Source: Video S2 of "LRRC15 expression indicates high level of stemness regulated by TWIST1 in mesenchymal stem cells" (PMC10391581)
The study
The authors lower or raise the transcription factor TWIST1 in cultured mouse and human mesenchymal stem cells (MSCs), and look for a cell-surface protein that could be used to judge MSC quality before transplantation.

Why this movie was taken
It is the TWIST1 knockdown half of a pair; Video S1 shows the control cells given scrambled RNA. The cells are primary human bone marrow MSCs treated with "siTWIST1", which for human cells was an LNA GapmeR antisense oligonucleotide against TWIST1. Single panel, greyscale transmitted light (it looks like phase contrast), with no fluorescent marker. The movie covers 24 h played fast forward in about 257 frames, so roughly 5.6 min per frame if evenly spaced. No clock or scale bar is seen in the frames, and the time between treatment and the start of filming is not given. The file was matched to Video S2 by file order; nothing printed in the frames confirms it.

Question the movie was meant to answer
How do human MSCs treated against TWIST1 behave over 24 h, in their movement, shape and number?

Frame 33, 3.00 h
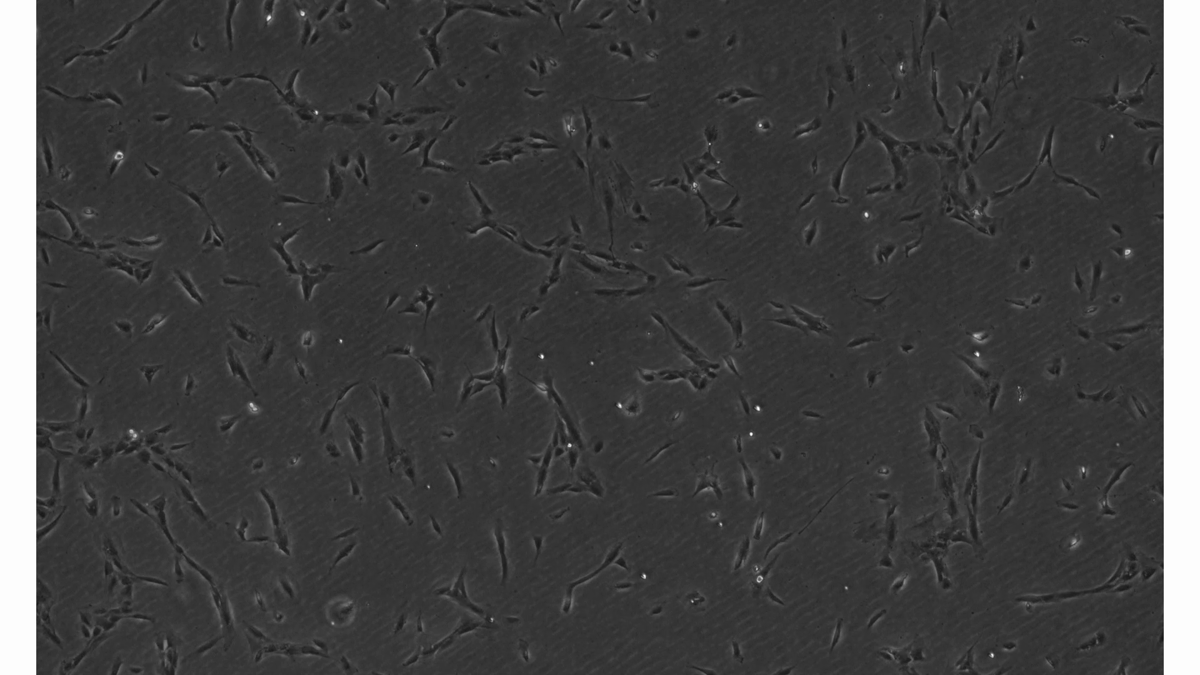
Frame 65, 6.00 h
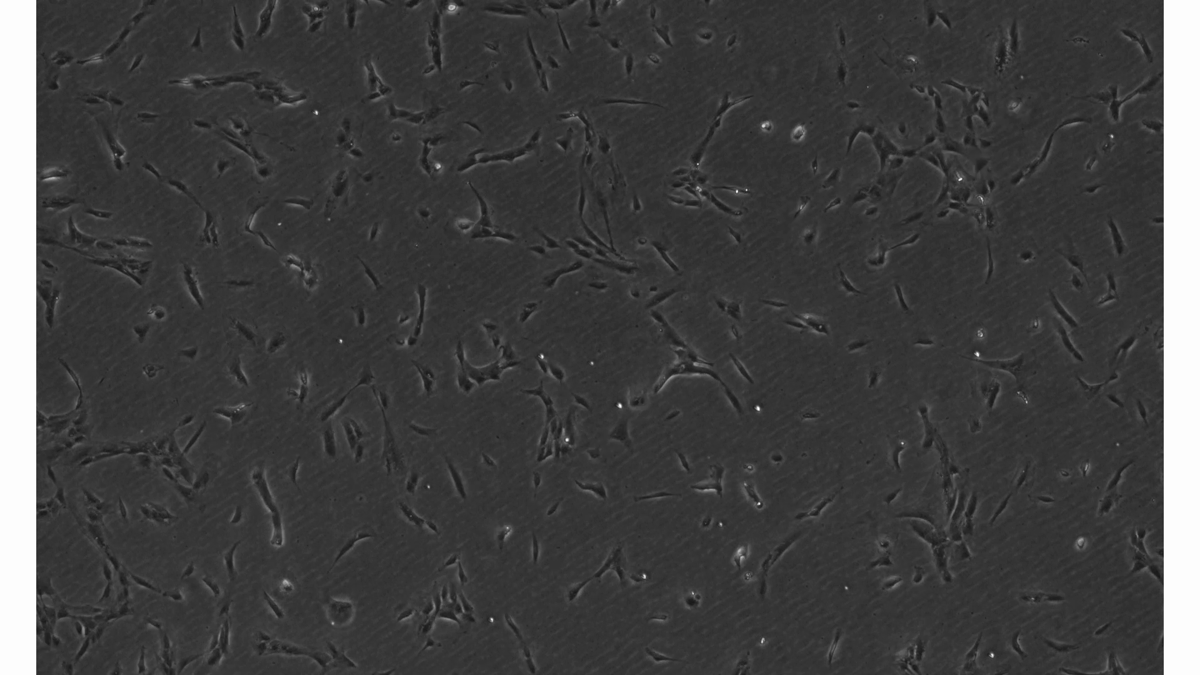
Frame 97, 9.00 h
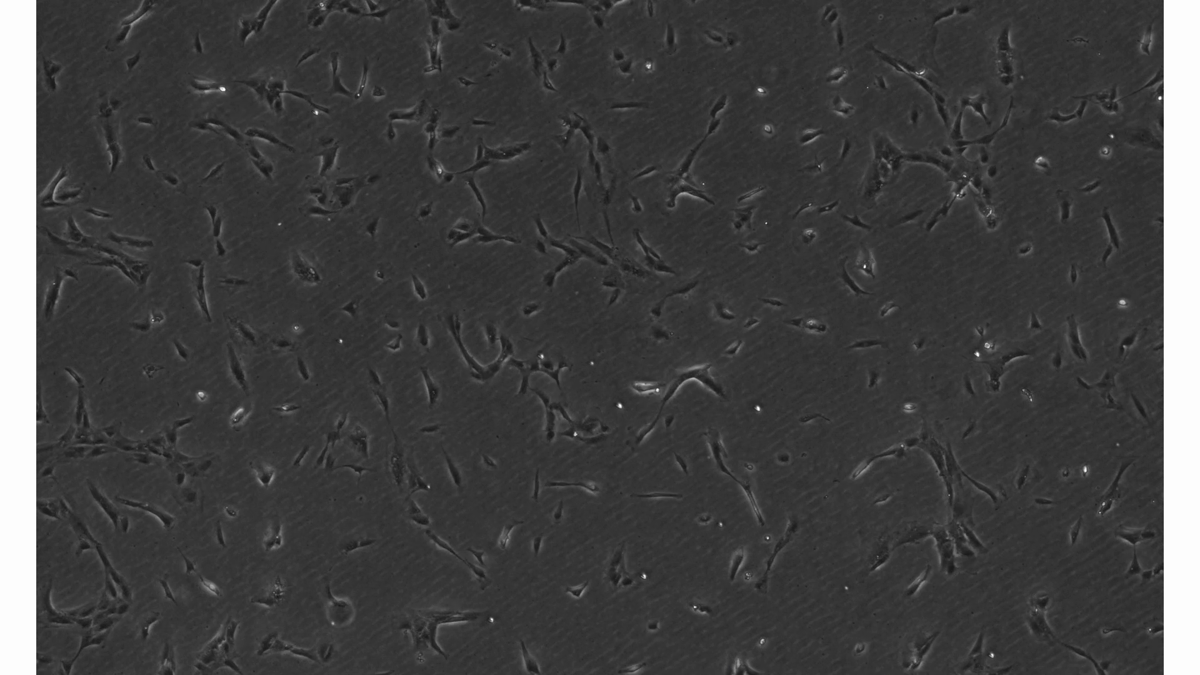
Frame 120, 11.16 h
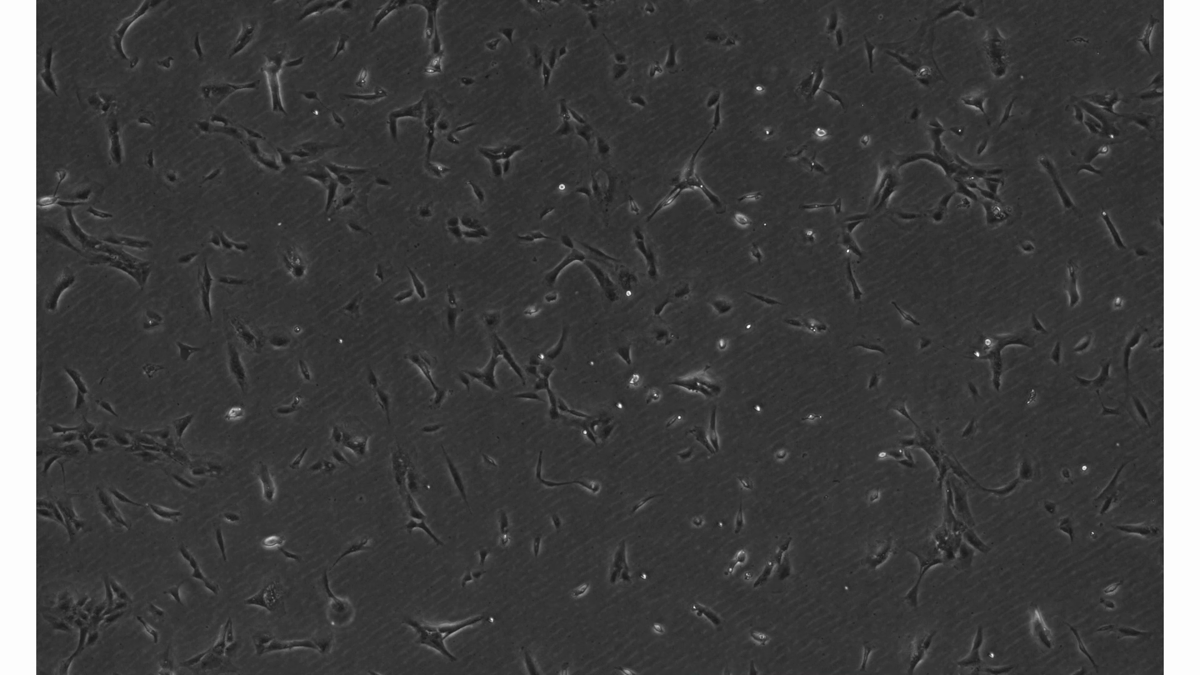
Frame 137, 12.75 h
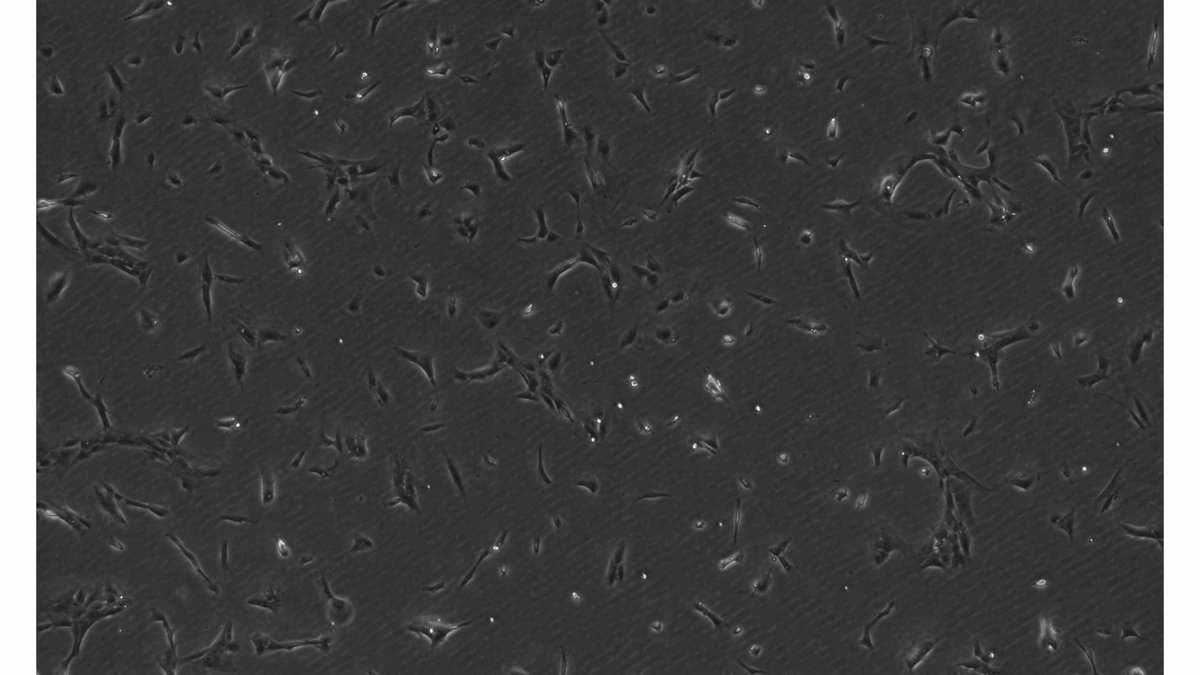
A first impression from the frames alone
A minority of small, dark, spread cells stays almost in place for most of the day, neither crawling, dividing nor rounding. Seen in the sampled frames: a compact dark cell keeps nearly the same address from about 0.7 to 24 h, and the spindle bundle keeps its address from about 2.7 to 24 h while contacts with passing neighbours come and go. The short spindle between them shifts only slightly from about 4 h. Meanwhile, the large tensioned groups around them break up. The notes describe the bundle only late, as a contact partner, and do not say that it is a long-term resident. Identity between sampled frames is inferred from place and shape. The possible meaning is inference: cells with low traction or slow adhesion turnover may survive because they do not pull themselves off, or they may be quiescent, senescent or fixed remnants. If real, the treated population contains at least two states with different fates, and averages of speed or spread number mix them.

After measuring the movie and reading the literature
A few treated stem cells never leave home
After TWIST1 was lowered, a few small stem cells stayed in one place for most of a day while still changing shape; whether they are a separate kind of cell or just the slow end of a slowed population cannot be settled, and other cells that sat still for hours rounded up in the end.

What could not be tested comes first. No marker shows whether the still cells are alive, senescent or low in TWIST1, there is one movie per arm, and fate could be read for only 18 of 42 isolated cells. Any claim about why they stay, or whether staying protects them, is open.

What is seen is narrower. The compact cell at (873,378) can be followed through all 257 frames with no step above 2.9 px and a net shift of 3.7 px; (604,147) is as still. Drift is 0.2 px or less and dust wanders under 0.3 px. Both cells keep changing outline, so fixed remnants or a succession of visitors are unlikely. The neighbouring 'bundle' is a refractile cluster left when a multicell chain retracts, and one short spindle crawls.

Are the residents a separate kind? Treated cells wander less than controls early on (4.7 against 7.2 px per 3 h, 260 and 223 tracks). Scaled by the median, the two ranges match in three periods, and the still tail is no larger in treated (13 of 260 against 11 of 223 early). That favours one range shifted downward. But when I added an artificial still class to control data, KS usually missed 8% and both tests missed 3%, so a rare class would escape. And one measurement goes the other way: 6 of 71 long tracks stayed below 2 px throughout, against 1 of 83 in control at 3 px. Long tracks favour still cells, and control crowding disturbs them, yet this lowers my confidence in the simple reading to 55%.

Does stillness protect? The 8 cells that stayed spread had been slower than the 10 that rounded (2.1 against 5.0 px, p 0.055), but the 24 unresolved cells were faster, which could create the trend. Automated tests leaned the same way with poor rounding calls. At least 3 cells that had sat still for hours then balled up: (456,477), (238,371) and (464,84). 'Never rounding' therefore describes cells picked because they lasted.

The paper reports suppressed motility and raised P16INK4A, and Figure 2A looks like the last frames of these movies. Figures 4D and S6 show bulk expression only. The nearest opened paper, PMC11538215, already describes migratory and non-migratory MSCs in one culture, with senescence in the latter. What is left as new is a handful of still cells in one knockdown movie. A nuclear label for complete tracks, a second oligonucleotide, and P16 or beta-galactosidase staining of the tracked field would decide it.

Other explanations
The rivals overlap, so the figures need not sum to 100%.
1. A rare distinct still state. About 30%. For: 6 of 71 against 1 of 83. Against: no excess in the scaled still tail.
2. Slow cells resist rounding. About 15%. For: of 42 isolated cells judged with speed hidden, 8 stayed spread (median 2.1 px) and 10 rounded (5.0 px), p 0.055; automated log-rank p 0.09-0.18, and 0.007-0.07 in an earlier version whose rounding calls were poor. Against: 24 of 42 unresolved, and these were faster (p 0.007), so loss of fast cells can make the trend; control leaned the same way in a check (p 0.09-0.23); at least 3 stationary cells rounded.
3. Senescent or quiescent. About 25%. For: P16INK4A up in the treated population. Against: senescent MSCs are described as enlarged, while the compact cell is small (about 67 px area; the whole-cell edge was not measured). No marker.
4. Dead or fixed remnants. About 5% for the compact cell and (604,147), which change outline for 24 h; about 30% for parts of the bundle.
5. Different cells taking turns. About 2% for those two: largest steps 2.9 and 1.0 px.
6. Toxic or off-target effect of the single LNA GapmeR. Cannot be separated from loss of TWIST1.

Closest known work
Nearest opened: PMC11538215 (passages): hMSC cultures hold migratory and non-migratory cells, the latter with more senescence and DNA damage. Same: both kinds in one culture. Differs: microchannels, adipose MSCs, passage ageing, no knockdown. Left as new: only that a few still cells occur in this one TWIST1-lowered movie.
PMC6447157 (passages): time-lapse of BMSC colonies, 16 +/- 13% of cells non-dividing; cells in colonies with slow-dividing progeny migrate less. Differs: no knockdown, no mass rounding.
PMC10828319 (opened by keyword; abstract): senescent-state heterogeneity by sequencing; no motility or TWIST1 passage returned.
PMC10391581 (source): population slowing only.
PMC4961955 (abstract only): LNA gapmer toxicity tied to RNase H1.
Searches for motility predicting rounding or survival found no match.

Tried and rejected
Automated fate from brightness and combined tracker: many false roundings on inspection; not relied on. By-eye fate of 42 cells: 24 unresolved, one reader, speed hidden but motion partly visible in the strips. Dark-occupancy map: found residents, but control crowding makes it a poor comparison. Scaled KS: little power below about 15% still cells, so its null is weak. Early windows also show fewer residents in control (1-3 against 6), so crowding alone is not a full explanation.

